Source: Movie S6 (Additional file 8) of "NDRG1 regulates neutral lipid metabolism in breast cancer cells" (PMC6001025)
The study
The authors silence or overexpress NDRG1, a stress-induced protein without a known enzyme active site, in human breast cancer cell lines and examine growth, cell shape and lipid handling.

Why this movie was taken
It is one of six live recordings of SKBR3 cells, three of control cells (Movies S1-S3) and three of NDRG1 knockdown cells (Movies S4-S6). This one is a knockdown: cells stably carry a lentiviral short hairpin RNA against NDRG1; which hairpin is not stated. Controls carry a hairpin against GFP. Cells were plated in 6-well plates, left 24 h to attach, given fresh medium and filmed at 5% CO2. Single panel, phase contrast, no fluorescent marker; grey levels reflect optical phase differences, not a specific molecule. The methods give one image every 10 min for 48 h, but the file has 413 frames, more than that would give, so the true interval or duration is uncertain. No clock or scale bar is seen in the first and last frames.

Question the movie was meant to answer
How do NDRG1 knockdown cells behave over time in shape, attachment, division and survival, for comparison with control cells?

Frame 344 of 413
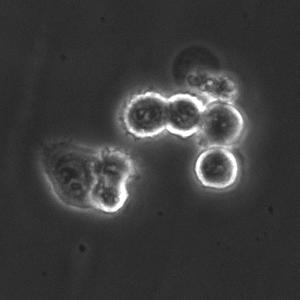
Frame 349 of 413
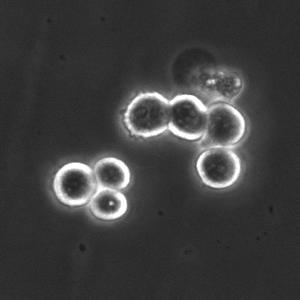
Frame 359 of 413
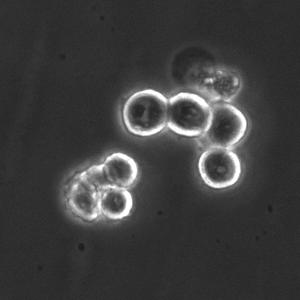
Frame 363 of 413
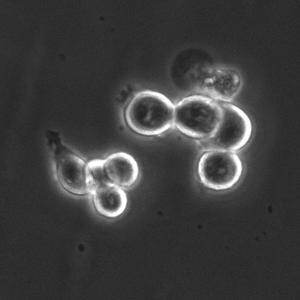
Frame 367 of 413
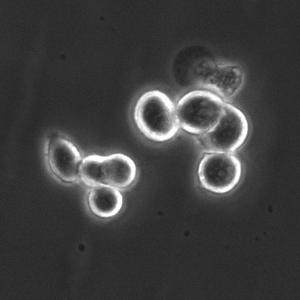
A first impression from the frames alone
A burst of edge ruffling or spreading comes shortly before each clear mitotic-type rounding. Seen: the round partner scallops near frame 311, is flat by about 319 and is a sphere at 330. The flat cell puts out a ragged sheet at 342-346 and is a sphere at 349. The outermost chain cell is scalloped at 344-354, has a ruffled patch near 361-363, and is a smooth sphere without nuclear detail at 367. The inner chain cell also roughens at 344 and looks stretched at 363-367 before rounding near 370. Known: cells usually lose substrate adhesion as they enter mitosis. Inference: a late-G2 burst of protrusion may come first, and could lay down the adhesions or retraction fibres used during division. Similar beading at 83-90 and 212-235 was not followed by division, so the link may be chance. The notes treat these ruffles one by one and do not raise a common pre-mitotic pattern.

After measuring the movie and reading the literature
Cell edges often ruffle before division
In films of one breast cancer cell line, edge movement rose by at least a tenth in 10 of 14 cells shortly before they rounded up to divide, in control and knockdown cells alike, but only 9 of 14 exceeded all measured non-dividing neighbours and equally strong ruffling also occurred without division.

Cells preparing to divide normally let go of the dish and round up. The first reader saw cells ruffle or spread just before. For the three cells named, 3 of 3, that is visible. The round partner scallops at 311-313, ruffles at 317, lies flat at 319-327 and is a sphere by 331. The flat cell extends a ragged sheet at 342-345 and is a sphere at 349. The outer chain cell ruffles before its sphere at 367; the inner one mostly stretches.

What could not be tested comes first. There is no cell-cycle or adhesion marker, so neither 'late G2' nor 'lays down adhesions' can be judged, and the other two knockdown films have no usable events. What went against the link: 5 of 14 cells do not exceed all non-dividing neighbours in the same frames; one control cell rounds from a quiet flat state; the flat cell's bursts at 83-90 and 215-235 are larger than its pre-mitotic one and led to no division; in the main film three cells rise 13-22% but non-dividing cells rise 0-17%.

What supports it: edge activity rises by 10% or more in 10 of 14 cells, and exceeds every measured neighbour in 9 of 14: S1 4 of 5, S3 1 of 1, S6 3 of 4, S2 1 of 4. Only 5 of 13 reach the 95th percentile of their own record. Pooled, 13 cells average the 80th percentile against 48 in a shift test that keeps each trace's rhythm (p=0.003); the main movie alone gives p=0.047 from four cells and weaker percentiles under earlier settings. Onsets were chosen by eye and some cells are adjacent pairs, so these p values are generous. Footprint rises 20% or more in 6 of 10 cells, but only 2 of 6 controls, so ruffling and spreading are not one event.

The best reading is a modest tendency, seen in controls as well as knockdown cells, for ordinary margin ruffling to increase late in interphase and merge into retraction. Early retraction, slow spreading and disturbance by a dividing neighbour probably each contribute; films cannot separate them. Published work shows adhesion shrinking in G2, which argues against an adhesion-laying burst.

The source paper describes flattening and rounding, not ruffling, in the passages read and Fig 3; part of its supplement was not read (a check covers the first part). Its statement that knockdown cells stay round has exceptions here, two cells of one film. More isolated cells with a cell-cycle reporter would decide the matter.

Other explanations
1) Start of retraction: knobs left as the margin withdraws. For: S2 cell 27-37 shows ruffles between bright retracting bays; main flat cell's sheet comes only 3-6 frames before its sphere. Against: main partner first enlarges its footprint by 42%; S1 pair ruffles and spreads for about 30 frames. Main cause 0.4.
2) Gradual interphase spreading, flatter cells showing more ruffle. For: area rises in 6 of 10 cells, gradually from about frame 200 in S1 pair and main flat cell. Against: S1 rightU, bottom and S3 big gain activity with area ratios 0.94, 0.94, 1.02. Main cause 0.3.
3) Chance from frequent ruffling. For: non-mitotic bursts at 83-90 and 215-235; 5 of 14 cells fail. Against: shift test p=0.003. 0.3.
4) Disturbance by a neighbour's division. For: chain roughens at 344 when the partner divides; in S2 non-dividing cells reach 1.4-2.87. Against: S1 rightU, pair and S3 big are not all beside a dividing cell; the flat cell's sheet starts two frames before. 0.15 overall, higher for 344-354 and S2.
5) Focus or brightness jumps: S1 frames 27, 36, 67 flagged and removed. 0.03.
Rivals 1, 2 and 4 can act together.

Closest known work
Nearest opened: PMC6122981 (Jones 2018; passages). Adhesion complex area rises G1 to S and falls in G2, with peripheral actin and adhesions, disassembly several hours before mitosis. Same: the cell margin is remodelled before rounding. Differs: HeLa/U2OS, adhesion complexes not ruffles; falling adhesion argues against an adhesion-laying burst. 
PMC3763371 (Matthews 2012; passages): HeLa phase films aligned to nuclear envelope breakdown, Ect2-driven margin retraction. Same: shape followed into mitosis. Differs: no protrusive phase in the passages read.
Abstracts only: PMC9106588, PMC10104879, PMC3535415, on adhesion loss and spreading through the cycle; no ruffling.
Memory only, a lead: Porter, Prescott and Frye 1973, CHO surface ruffles and microvilli in G2; not found by search.
Left as new: only a modest live-film count of edge activity before rounding in SKBR3 (9 of 14 cells above neighbours).

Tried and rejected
Dark-pixel ruffle index: mixed and against in places - outer and inner 0 px, S1 mid percentile 0.00 and rightU 0.06 although rightU visibly ruffles; dominated by debris and by flat cells darker than background, so dropped. S4/S5: no definable flat-to-round onset. An effect that needs NDRG1 knockdown: rejected, since controls show it; a difference in size between genotypes was not tested. 'Before each rounding': rejected (S1 mid). Six literature searches found no direct report of pre-mitotic ruffling; this covers only openly licensed titles and abstracts.

